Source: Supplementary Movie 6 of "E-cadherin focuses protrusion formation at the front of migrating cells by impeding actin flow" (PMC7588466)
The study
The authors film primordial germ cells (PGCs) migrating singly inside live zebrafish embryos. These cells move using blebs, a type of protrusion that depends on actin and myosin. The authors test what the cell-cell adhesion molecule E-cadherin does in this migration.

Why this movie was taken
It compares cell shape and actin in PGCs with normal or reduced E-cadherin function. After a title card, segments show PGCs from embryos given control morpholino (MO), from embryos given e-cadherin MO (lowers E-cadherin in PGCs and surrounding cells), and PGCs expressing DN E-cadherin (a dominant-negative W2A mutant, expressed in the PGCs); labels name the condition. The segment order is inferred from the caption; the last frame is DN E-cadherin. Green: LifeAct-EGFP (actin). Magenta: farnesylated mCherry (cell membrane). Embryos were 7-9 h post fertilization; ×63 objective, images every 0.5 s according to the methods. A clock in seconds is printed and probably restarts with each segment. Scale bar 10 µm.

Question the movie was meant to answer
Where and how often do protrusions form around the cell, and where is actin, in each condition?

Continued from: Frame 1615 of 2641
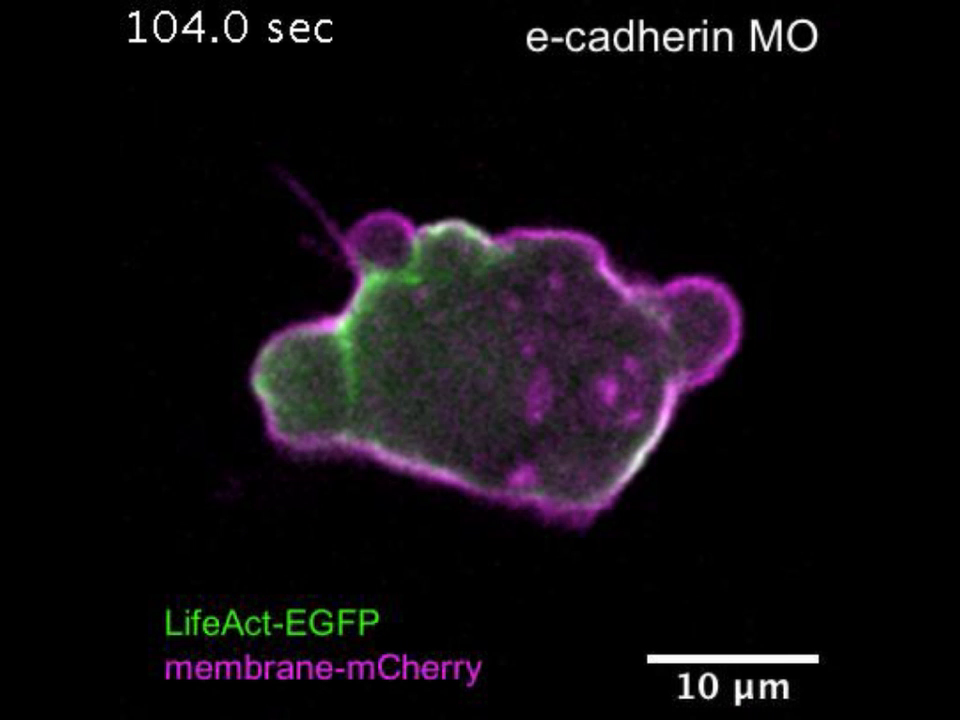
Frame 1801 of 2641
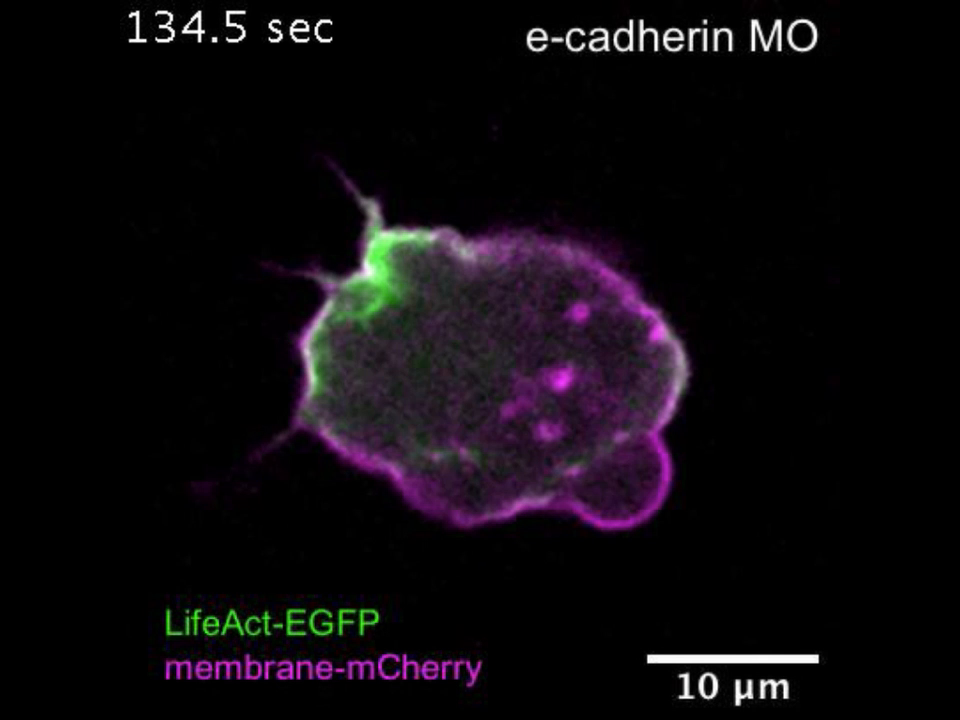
With E-cadherin lowered, this PGC now blebs mainly around its actin-poor half, while its actin-rich pole contracts. The flank bleb swells from about 4 to 6 µm by 106.5 s, gains LifeAct by 119-124.5 s, then collapses into bright cortex. The tip bleb also loses its internal scar and flattens. That pole retreats about 3 µm, leaving thin strands that are probably retraction fibres, so its actin probably marks contracting cortex rather than an advancing front.

The actin-poor end's bleb crumples as a neighbour inflates from 119 s. The other flank, quiet until now, then bulges from about 124.5 s over broken remnants of cortex. At its corner a hazy lobe is visible by 131 s and resolves at 133.5 s, when focus shifts, into a nearly bare 5 µm bleb with old cortex across its base, so it had probably been inflating partly out of plane. Contraction may be pushing cytoplasm there, but the cell mainly rounds up, shortening from roughly 28 to 23 µm without clear advance.

No part of the outline is therefore stably protected from blebbing in this cell.

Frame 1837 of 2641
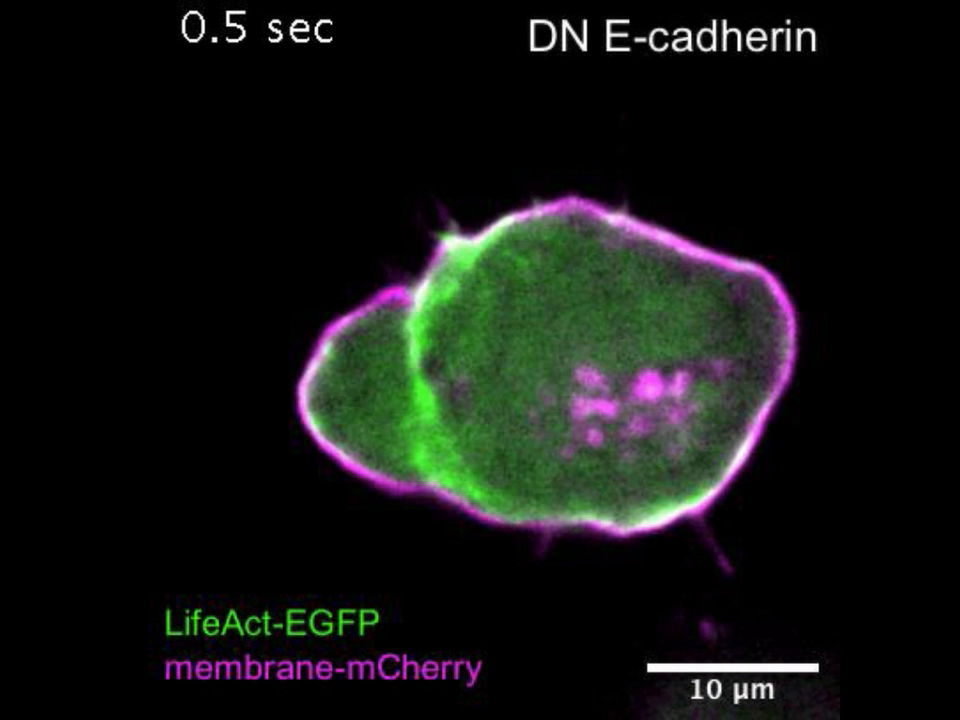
This is a third PGC, which expresses dominant-negative E-cadherin while its neighbours should keep theirs, so any defect would point to adhesion in the PGC itself. W2A removes the tryptophan that cadherins swap to bind across cells. The mutant probably competes with native E-cadherin, perhaps for catenins.

The cell is blebbing at its actin-rich pole, with a bleb about 12 µm across at its base and 6-7 µm long. A thick, nearly continuous LifeAct band, probably the old cortex, crosses the base. LifeAct already lines parts of the bleb's rim, so this bleb is probably past its bare stage and rebuilding cortex. Vesicle-like membrane bodies remain in the main body.

LifeAct also lines parts of both flanks, particularly toward the opposite end, whose tip is nearly bare. No second bleb is obvious, so at this instant the cell resembles the control more than the knockdown cell. Only later frames can show whether blebbing stays confined. The thin strands on its sides could be retraction fibres or filopodia.

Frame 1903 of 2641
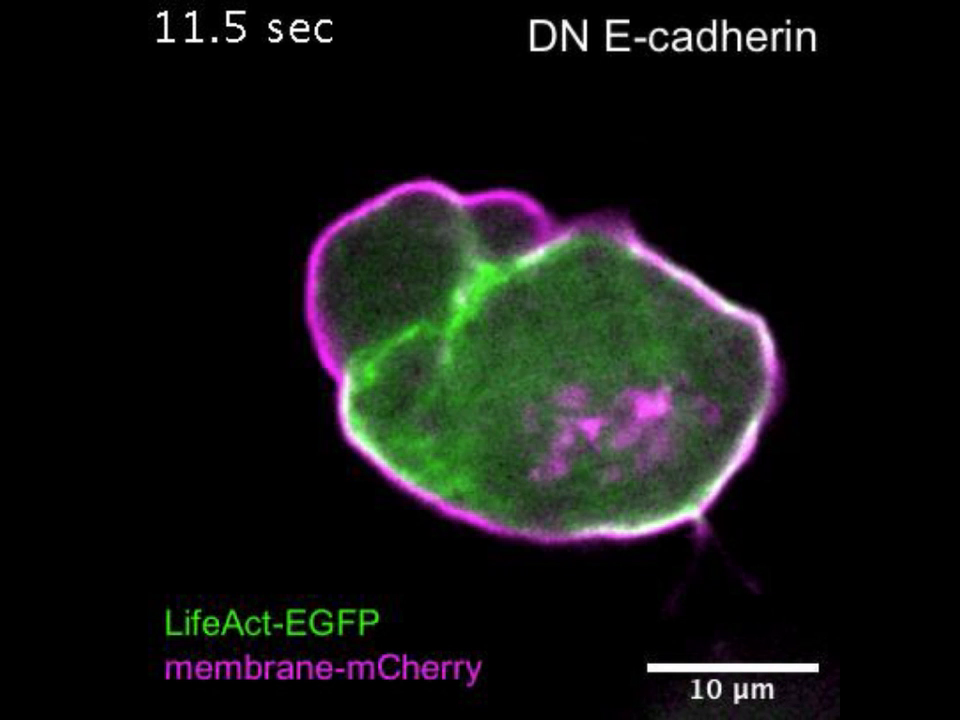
With dominant-negative E-cadherin, this PGC launches two new blebs in about 10 seconds, each beside the one before, so blebbing is stepping from the actin-rich pole toward one flank. The first starts in the notch between the existing bleb and the body at 2 s, reaches about 7 µm wide by 4.5 s, then slows to roughly 9 µm. Its membrane remains nearly LifeAct-free while the older bleb's rim stays as an arc across its base. That older bleb shortens and merges into the body under a well-lined rim, and its contraction may help feed its neighbour.

By 9.5 s, membrane peels away beside a faint LifeAct line on the new bleb's flank side, becoming a bare 5 µm bleb by 11.5 s; the weak new cortex there probably yielded early. Part of the original basal scar has meanwhile dispersed.

The opposite end gains LifeAct and shifts about 1 µm inward without blebbing. The control also switched shoulders, so this turnover looks faster, but confinement to one pole is not yet clearly lost.

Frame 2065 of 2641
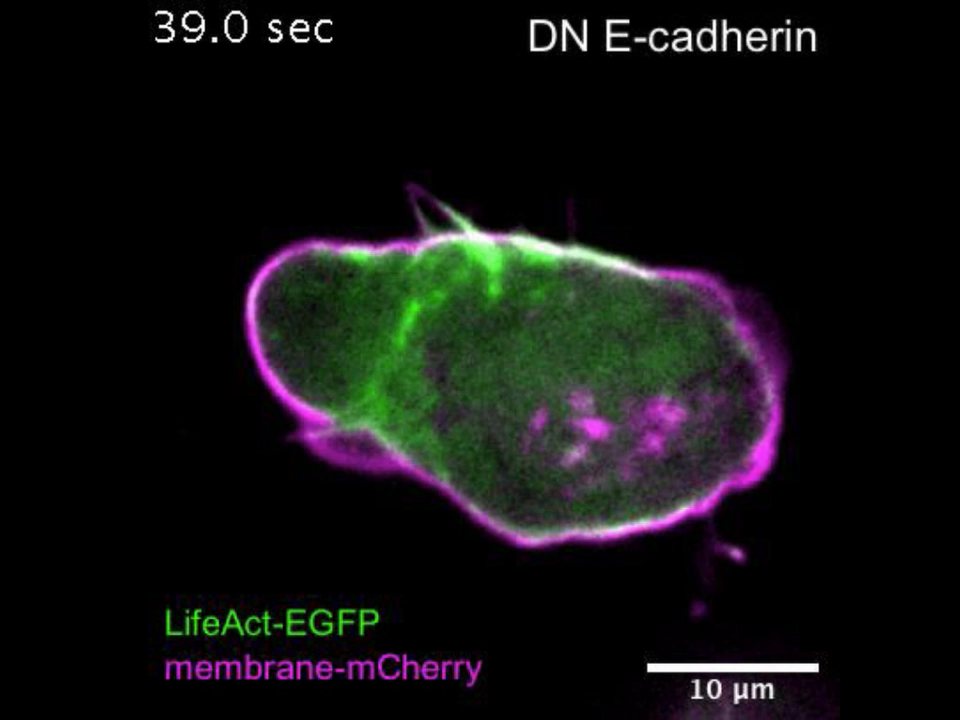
With dominant-negative E-cadherin, this PGC abandons its step toward the flank and blebs again from the other side of the same actin-rich pole. The large bleb gains LifeAct from 16.5 s, first on its flank side, where the cortex thickens and pulls in. Membrane on its opposite side then lifts off dense cortex by 20.5 s, so contraction of the rebuilt cortex probably drives cytoplasm toward the weaker side. This bulge grows slowly until 29.5 s, swells quickly into a nearly bare bleb about 10 µm wide by 34 s, and begins lining with LifeAct by 39 s.

Spikes, some with LifeAct, remain where the old bleb shrank, probably retraction fibres. The pole extends about 3 µm, but the opposite end and internal vesicles barely move: the cell stretches without carrying its body forward. That end has lost much of its LifeAct lining, and hazy membrane there from 34 s could be shallow or out-of-plane blebbing. Clear large blebs still arise only at one pole.

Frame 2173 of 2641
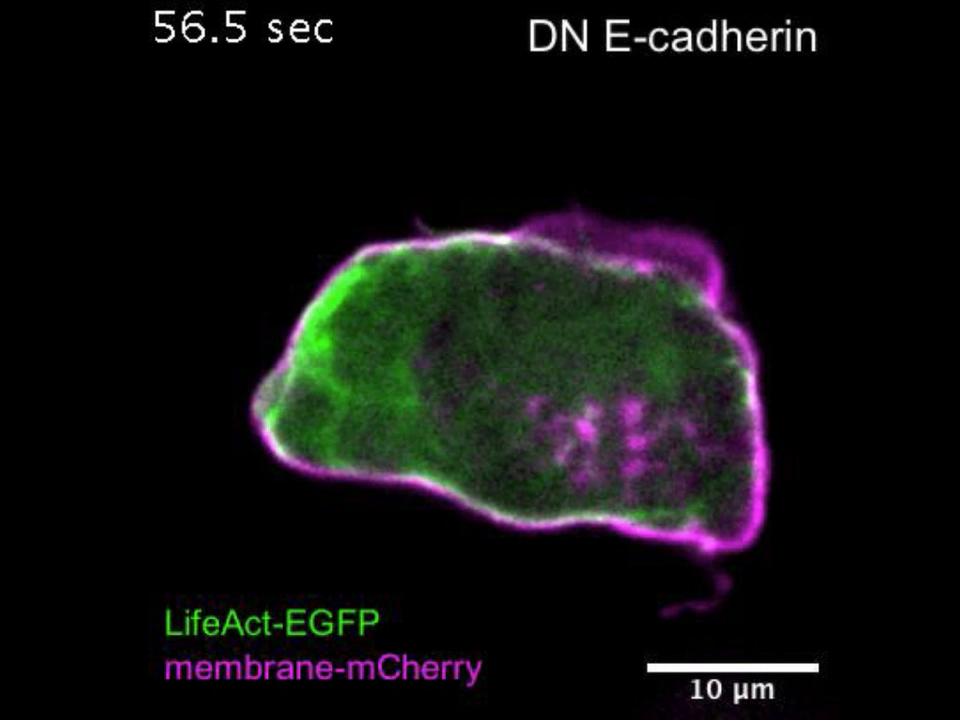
With dominant-negative E-cadherin, this PGC now blebs at both ends, so confinement to the actin-rich pole is failing. At that pole, the large bleb's rim gains LifeAct by 44.5-48 s, then pulls back about 3 µm while thickening into dense cortex; its basal scar has largely dispersed about 20 s after inflation, as in the control. A neighbouring bleb, hazy at its base when the interval opens, comes into view from 41.5 s, nearly bare except for actin strands, probably remnants of the older rim. It gains a LifeAct lining by 54-56.5 s.

At the opposite end, LifeAct separates slightly from one corner's membrane by 50.5 s, and that corner juts out as a nearly bare bulge by 54 s. On the other side of the cell, a hazy patch of membrane appears on the flank at about 51 s and spreads 12 µm along it to the end's other corner by 56.5 s, outside a lined membrane contour, probably a broad bleb inflating mostly out of plane. Contraction at the actin-rich pole may be driving cytoplasm to these sites. The internal vesicles barely move, so turnover again yields no clear advance.

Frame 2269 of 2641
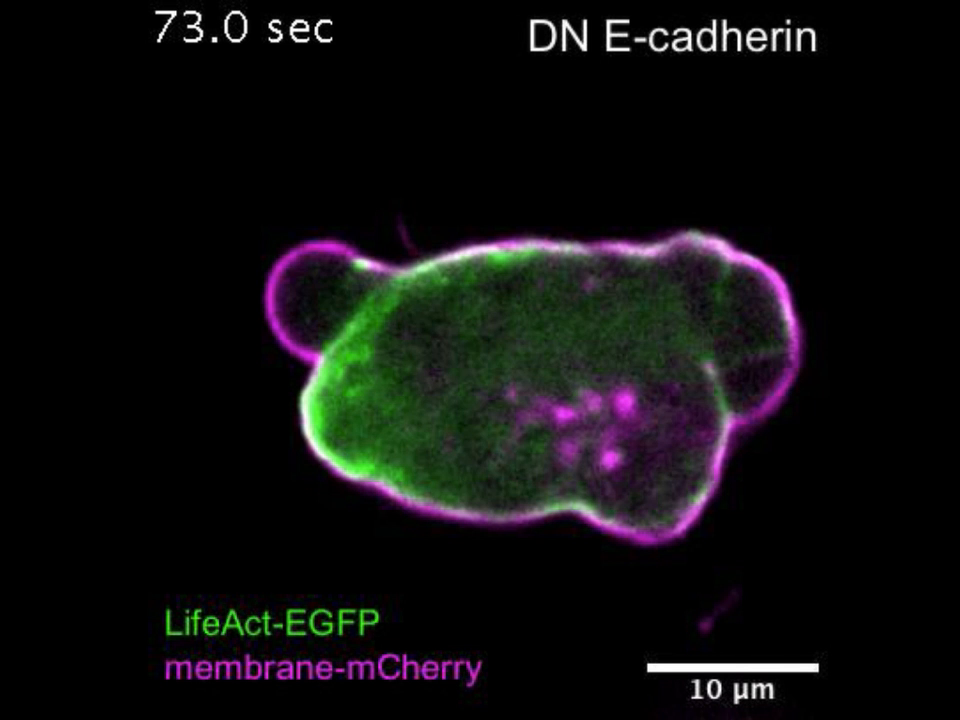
With dominant-negative E-cadherin, this PGC now inflates clear blebs at both ends at once, so blebbing has escaped the actin-rich pole, as in the knockdown cell. Where the hazy flank membrane met the actin-poor end, the corner swells into a round bleb by 59.5-62 s, then spreads along the end from 64.5 s to about 10 µm wide. The membrane probably peels progressively from the cortex, leaving old cortex as a shortening arc. By 73 s LifeAct lines the bleb's older side while its newest side remains nearly bare. The hazy flank membrane sharpens and gains LifeAct, supporting an initially out-of-plane bleb.

The actin-rich pole absorbs its small tip bleb by 64.5 s and recedes almost 3 µm. Its contraction may pressurize the cytoplasm, but it also blebs: a bare shoulder bleb appears by 67 s and reaches nearly 7 µm wide by 73 s over dense cortex. With the end's other corner, which had bulged earlier, also drawing in, these competing protrusions yield no clear advance.

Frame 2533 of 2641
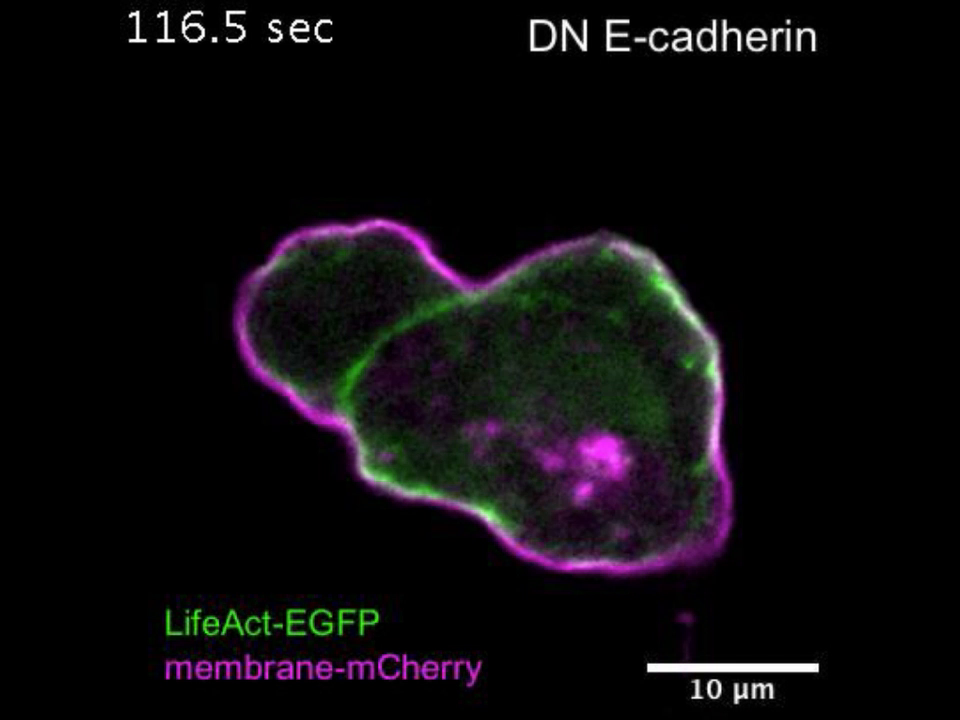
With dominant-negative E-cadherin, this PGC runs large blebs at its original actin-rich pole, its actin-poor end and the flank between, so blebbing has no stable front. The shoulder bleb spreads across the whole pole by about 82 s, probably by peeling membrane from cortex, which remains as a bright band. LifeAct lines it by 94.5 s and thickens as it shrinks by 102 s, while the scar fades to half by about 95 s and to a quarter by 103 s: repair still works, on a time scale of tens of seconds like the control's.

As the actin-poor end's bleb is absorbed, hazy membrane on the nearby flank at 87 s resolves into a nearly bare bleb about 11 µm wide by 102 s, which gains LifeAct and flattens by 116.5 s. Meanwhile a small bare bleb at the contracting pole grows from 5 to about 10 µm wide and remains mostly unlined.

LifeAct at the original pole is now mainly in the scar and lower edge, while the opposite end's rim is brighter. A bare bleb occupying the pole would give that pattern, so it may be a passing phase of the bleb cycle rather than lasting loss of polarity. The vesicles drift about 2 µm sideways, with no advance along the cell's axis.

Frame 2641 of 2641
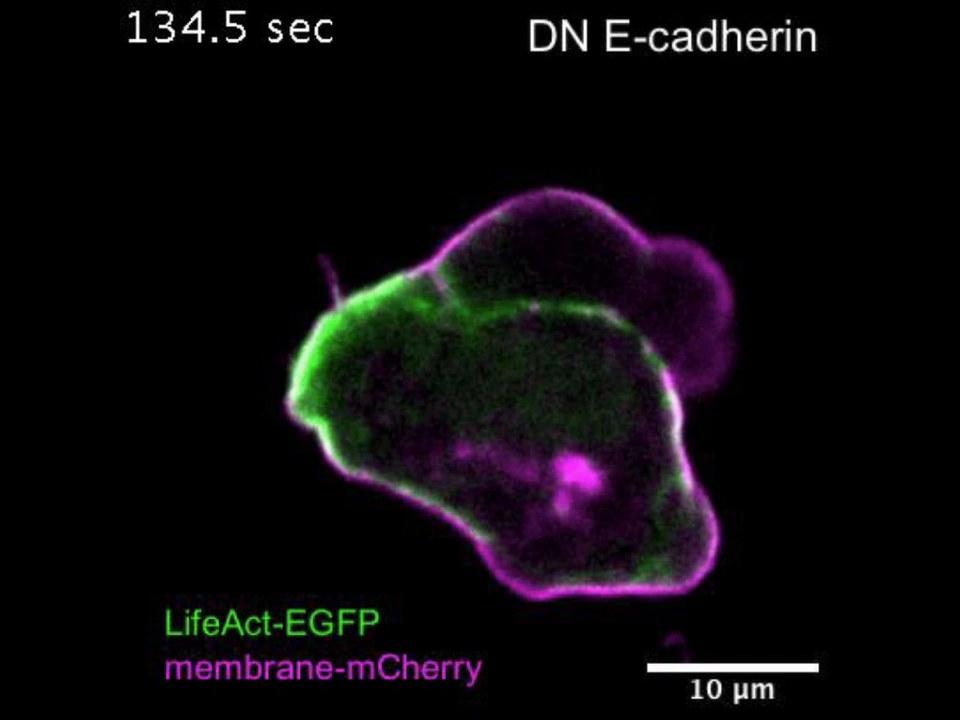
With dominant-negative E-cadherin, this PGC contracts its original actin-rich pole while the adjoining flank gives way, so protrusion moves sideways again. LifeAct lines that pole's bleb by 123 s and thickens into dense cortex by 129 s, as the scar fragments and clears. The pole recedes about 3 µm, leaving a probable retraction fibre. Contraction probably drives cytoplasm into the flank: a hazy lobe at 125.5 s becomes a bare bleb about 12 µm wide by 129 s, over continuous old cortex. A second lobe then spreads beside it, probably partly out of plane because lined membrane persists beneath. A small bleb also opens at the opposite end's corner by 119.5 s and broadens into the body.

LifeAct is again strongest at the original pole, so actin polarity fluctuates with each bleb cycle here without being lost. Across these three single cells, repair and contraction persist, but only the control largely confines blebs to one pole, consistent with E-cadherin stabilizing the front.

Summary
PGCs bleb when contractile pressure pushes membrane away from the actin cortex. LifeAct then lines the bare membrane as the old cortex fades, and the new cortex compacts as the bleb shrinks. Each of the three cells was followed for 134.5 s. The control PGC repeated this cycle at one actin-rich pole (20.5–39.5, 59–77 and 95.5–134.5 s), alternating between shoulders and showing only a possible minor bleb at its rear (86.5 s). With E-cadherin lowered, the PGC blebbed from its flank by 13 s, its actin-rich pole by 24.5 s, its actin-poor end by 76.5 s and its opposite flank from about 124.5 s. It then rounded up, shortening from about 28 to 23 µm. The PGC expressing dominant-negative E-cadherin first blebbed around one pole, then at both ends and hazily along a flank (51–73 s), and clearly along its flank (102–134.5 s). Both treated cells kept rebuilding and contracting cortex. All three outlines shifted only 2–3 µm toward the actin-rich pole (2.1, 3.2 and 1.7 µm), so these clips do not show that the treated cells advanced less.

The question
The movie answers where protrusions form better than how often. About 97% of the control's fast outward edge movement lay within 60° of its actin-rich pole, against 59% in the knockdown cell and 45% in the dominant-negative cell, which blebbed at both ends and along flanks. Edge tracking found 4 outward events of at least 1.5 µm in the control, 12 in the knockdown and 14 in the dominant-negative cell (7, 17 and 16 at a 1 µm threshold); overlapping and out-of-plane blebs keep these counts approximate. Edge LifeAct in the actin-rich third exceeded that in the opposite third in 99% of control frames, but in only 65% and 55% of knockdown and dominant-negative frames, where it swung with each bleb cycle. LifeAct brightness fell to 29–51% of its starting value in all three cells, probably partly by bleaching, so only its distribution can be compared over time. One cell per condition, single optical sections and focus jumps (control 40 s; knockdown 48 and 133.5 s) prevent a firm conclusion about frequency or migration.

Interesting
1. Old cortex falls to about a quarter of its LifeAct in roughly 20–30 s in all three cells, even where bleb placement fails. One measured scar per cell halved faster in the control (about 9 s after its peak) than in the treated cells (about 16–19 s), but single scars, bleaching and focus cannot settle whether that is real. E-cadherin may influence where cortex yields more than how it is repaired. Low to moderate confidence; measure LifeAct recovery and scar loss across many cells, with volumetric imaging.

2. New blebs often inflate as a neighbouring lined bleb contracts, in treated cells and at the control's shoulders. In the knockdown cell the flank bleb began to sink at about 15–18 s and the next bleb started at about 20 s. Contraction may pass pressure to the weakest cortex, as PGC blebs elsewhere inflate by redistributing cytoplasm without a change in cell volume (PMC6391022), but coincidence is possible when blebs are frequent. Moderate confidence; image myosin, correlate the timing, and trigger local contraction optogenetically.

3. Large flank blebs in treated cells rise over nearly continuous old cortex (49 s in the knockdown; 134.5 s in the dominant-negative cell), and so does the control's front bleb at 121.5 s. Membrane detachment is therefore fairly likely to be the usual start of a bleb in all three, although small tears outside the section could be missed, and what differs is where it happens. In other work, blocking E-cadherin enhances rearward actin flow and widens the bleb-prone front (PMC8260996), while linkers such as Ezrin are concentrated at the rear of PGCs (PMC8260996). This movie measures neither; track cortical flow and active ezrin, and test whether an artificial membrane–cortex linker restores confinement.

